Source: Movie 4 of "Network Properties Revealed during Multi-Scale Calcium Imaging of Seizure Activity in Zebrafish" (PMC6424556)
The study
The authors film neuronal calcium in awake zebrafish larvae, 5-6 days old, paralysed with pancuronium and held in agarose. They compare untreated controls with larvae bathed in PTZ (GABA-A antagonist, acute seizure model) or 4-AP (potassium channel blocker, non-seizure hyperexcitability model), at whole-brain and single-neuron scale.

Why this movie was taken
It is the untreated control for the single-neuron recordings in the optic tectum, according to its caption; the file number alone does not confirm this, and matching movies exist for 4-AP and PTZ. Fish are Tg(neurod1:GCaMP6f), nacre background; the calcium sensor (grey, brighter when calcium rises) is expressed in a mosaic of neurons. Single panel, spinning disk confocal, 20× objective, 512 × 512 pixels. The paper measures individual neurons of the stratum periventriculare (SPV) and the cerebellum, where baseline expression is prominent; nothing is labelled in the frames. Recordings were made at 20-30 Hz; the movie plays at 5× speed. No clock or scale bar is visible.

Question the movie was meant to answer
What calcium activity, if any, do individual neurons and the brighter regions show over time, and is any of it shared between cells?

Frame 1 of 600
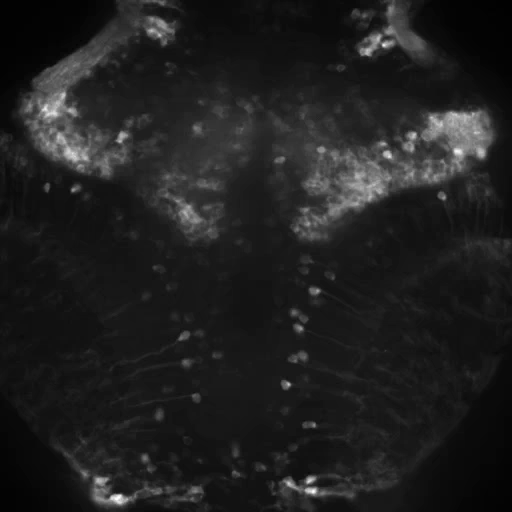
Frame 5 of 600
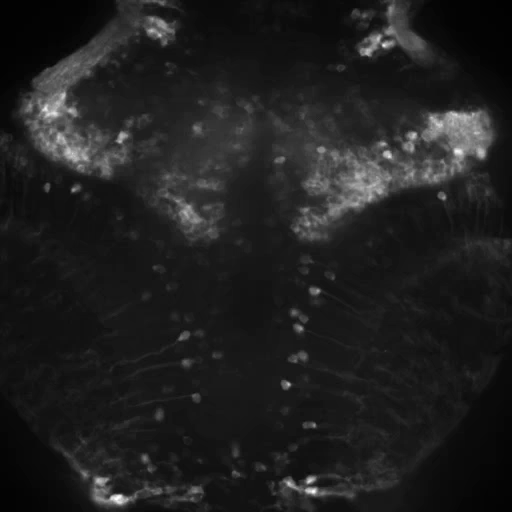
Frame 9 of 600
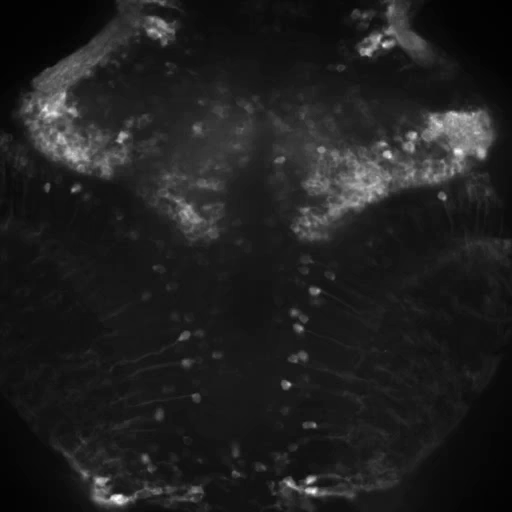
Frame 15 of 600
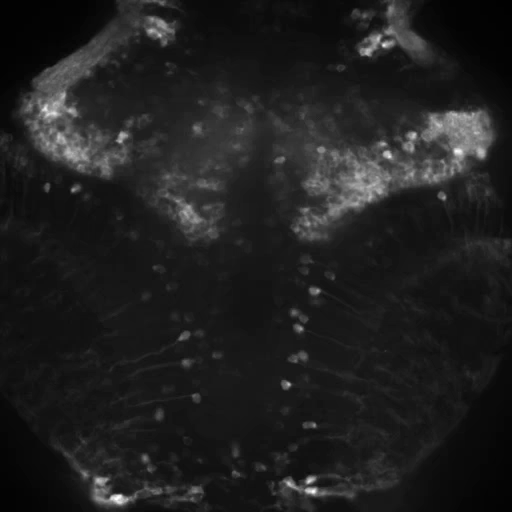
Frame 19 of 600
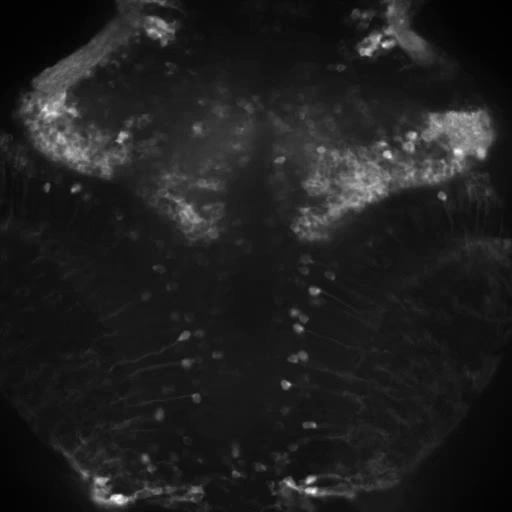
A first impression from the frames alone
A bilateral calcium rhythm in the lateral cerebellum of a paralysed, undrugged larva. The lateral cerebellum brightens about every 20 frames for most of the recording. The kymograph shows steep onsets and slower decays, and earlier measurement put the two sides within about one frame of each other. Neither the paper's background nor the control label predicts this rhythm. Lateral granule cells in fish are known to receive vestibular and lateral-line related input, and motor copies also reach the hindbrain. Possible drives are therefore a central swim or ventilation command, or periodic mechanosensory input such as heartbeat, bath flow or rig vibration. The rhythm is seen; its cause is a guess. If the movie keeps every frame, the interval is about 0.6-1 s.

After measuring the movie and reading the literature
Steady two-sided rhythm in an undrugged larva's cerebellum
In one paralysed, undrugged zebrafish larva, areas at the far left and far right of the cerebellum brighten together about every 20 frames (probably about once a second), with signs that fibre bundles just behind them brighten in the gaps; what drives this is unknown.

First, what could not be tested: nothing recorded here shows what drives the rhythm, there is no calcium-insensitive colour, and there is one control larva at this magnification.

In that larva the rhythm is real. The smooth right lateral patch brightens 30 times in 600 frames, every 19.4 frames on average with 16% spread. The left lateral cluster follows within about one frame (r=0.86-0.90 after frame 130, above every circular shift; 0.71-0.81 with milder filtering). The left is less regular: 23 and 12 separable peaks in its two areas, and stronger slow changes than the 20-frame beat. Beats climb over about 8 frames, while isolated events elsewhere reach half height in 2-3, so each beat is probably a build-up of activity (inference).

After the fact I found a second phase. The right posterior fibre bundle brightens in the gaps (r=-0.82). The left one does so less clearly: -0.53, about equal to the worst chance shift, and -0.75 only at a lag chosen afterwards. One left-edge cell with events to about 100% also fires in the gaps (map). A wider left box overlapping the bundle is in phase. There is no whole-frame movement, and 8 of 9 bright objects outside the patch stay steady; the ninth does not. Local depth movement is unlikely, not excluded.

No clock is shown. Methods imply 20 Hz, and tectal events (4 in 55 control cells, 28 in 48 4-AP cells) fit about 30 s per movie, so about one beat per second. The short seizure in Movie 6 (29 frames) leaves a 5 s period possible.

My first choice for the drive, at 35%, is a copy of the jaw/gill command: larvae of 5 dpf gape at about 0.8 Hz. Fictive swimming is close behind: a paralysed larva imaged earlier had 0.2 Hz spinal bouts with correlated bilateral clusters, probably medial octavolateralis. Vibration or flow is not excluded.

The rhythm was found in 0 of 5 other movies, 3 of them measured. The 4-AP larva has synchronous but irregular lateral cerebella; the other two tests are weak. It may belong to this fish or rig.

The paper does not report it in the text and figures I read (Figs 1, 3, 5). Its control cerebellum trace is flat; whole-cerebellum averaging leaves a 0.5% ripple. Bilateral rhythm-linked activity at this level is a known kind; the lateral cerebellar site and opposite-phase bundle are what I did not find, in a limited search.

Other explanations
(1) Fictive swim bouts with a motor copy, about 27%. For: PMC3620503 reports 0.2 Hz spinal bouts in a paralysed larva with correlated bilateral clusters, probably medial octavolateralis; matches the period if the true rate is about 4 Hz. Against: regularity; probable 1 s period. No motor record.
(2) Periodic mechanosensory input (vibration, bath flow, heartbeat acting on ear or lateral line), about 15%. For: octavolateral region; opposite hair-cell polarities could give opposite phases. Against: cycles of 11-26 frames are poor for a machine; heartbeat of 2-3 Hz (established knowledge) does not fit 1 Hz sampled at 20 Hz. Not excluded.
(3) Intrinsic cerebellar or octavolateral oscillation, eye-movement rhythm, or other, about 13%. No test.
(4) Depth motion, registration, lamp or codec artefact, about 10%. Against: no frame motion, 8 of 9 bright objects steady, single-cell transients to 100% in the gaps. For: the ninth object changes -0.52% per SD, and the right-side local y shift (0.026 px) correlates 0.76 with the rhythm, probably because the patch changes brightness. Purely local depth motion, including as the source of the antiphase bundles, is not excluded.

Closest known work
Nearest, PMC3620503 (opened at passages): paralysed larva, 0.2 Hz synchronous spinal bouts read as fictive swimming, correlated with two bilateral clusters probably in the medial octavolateralis nucleus. Same: undrugged, paralysed, rhythm-linked bilateral octavolateral synchrony. Left as new: location in lateral cerebellum, a probably faster beat, and the opposite-phase bundles.
PMC8265374 (opened at passages): larval jaw gape about 0.8 Hz at 5 dpf. Same: frequency, if 20 Hz. Differs: movement, no cerebellum.
PMC5701187 (opened at passages): granule-cell calcium during optokinetic behaviour; eminentia granularis not reliably labelled. Differs: visual drive.
PMC5444900, PMC6374073, PMC6947483 (abstracts only): motor-related Purkinje activity; motor inhibition of lateral-line hair cells. No free-running granule rhythm.

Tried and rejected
Whole-frame motion, frame repeats, saturation and codec steps as causes. Bright objects outside the patch as depth controls: 8 of 9 steady, one at -0.52% per SD. Chance by circular shift (left bundle weak) and AR(1) surrogates (only just passed). The same rhythm in 4-AP and PTZ. Timing from ictal width: Movies 3 and 6 disagree, kept as an alternative scale. Pixelwise event kinetics of the 5x movies: too noisy. PMC9923008: search terms found no passage. Literature searches found no direct precedent.
Not run: lag-matched null for the left bundle, and an independent period for the bundles; the call budget was used up.

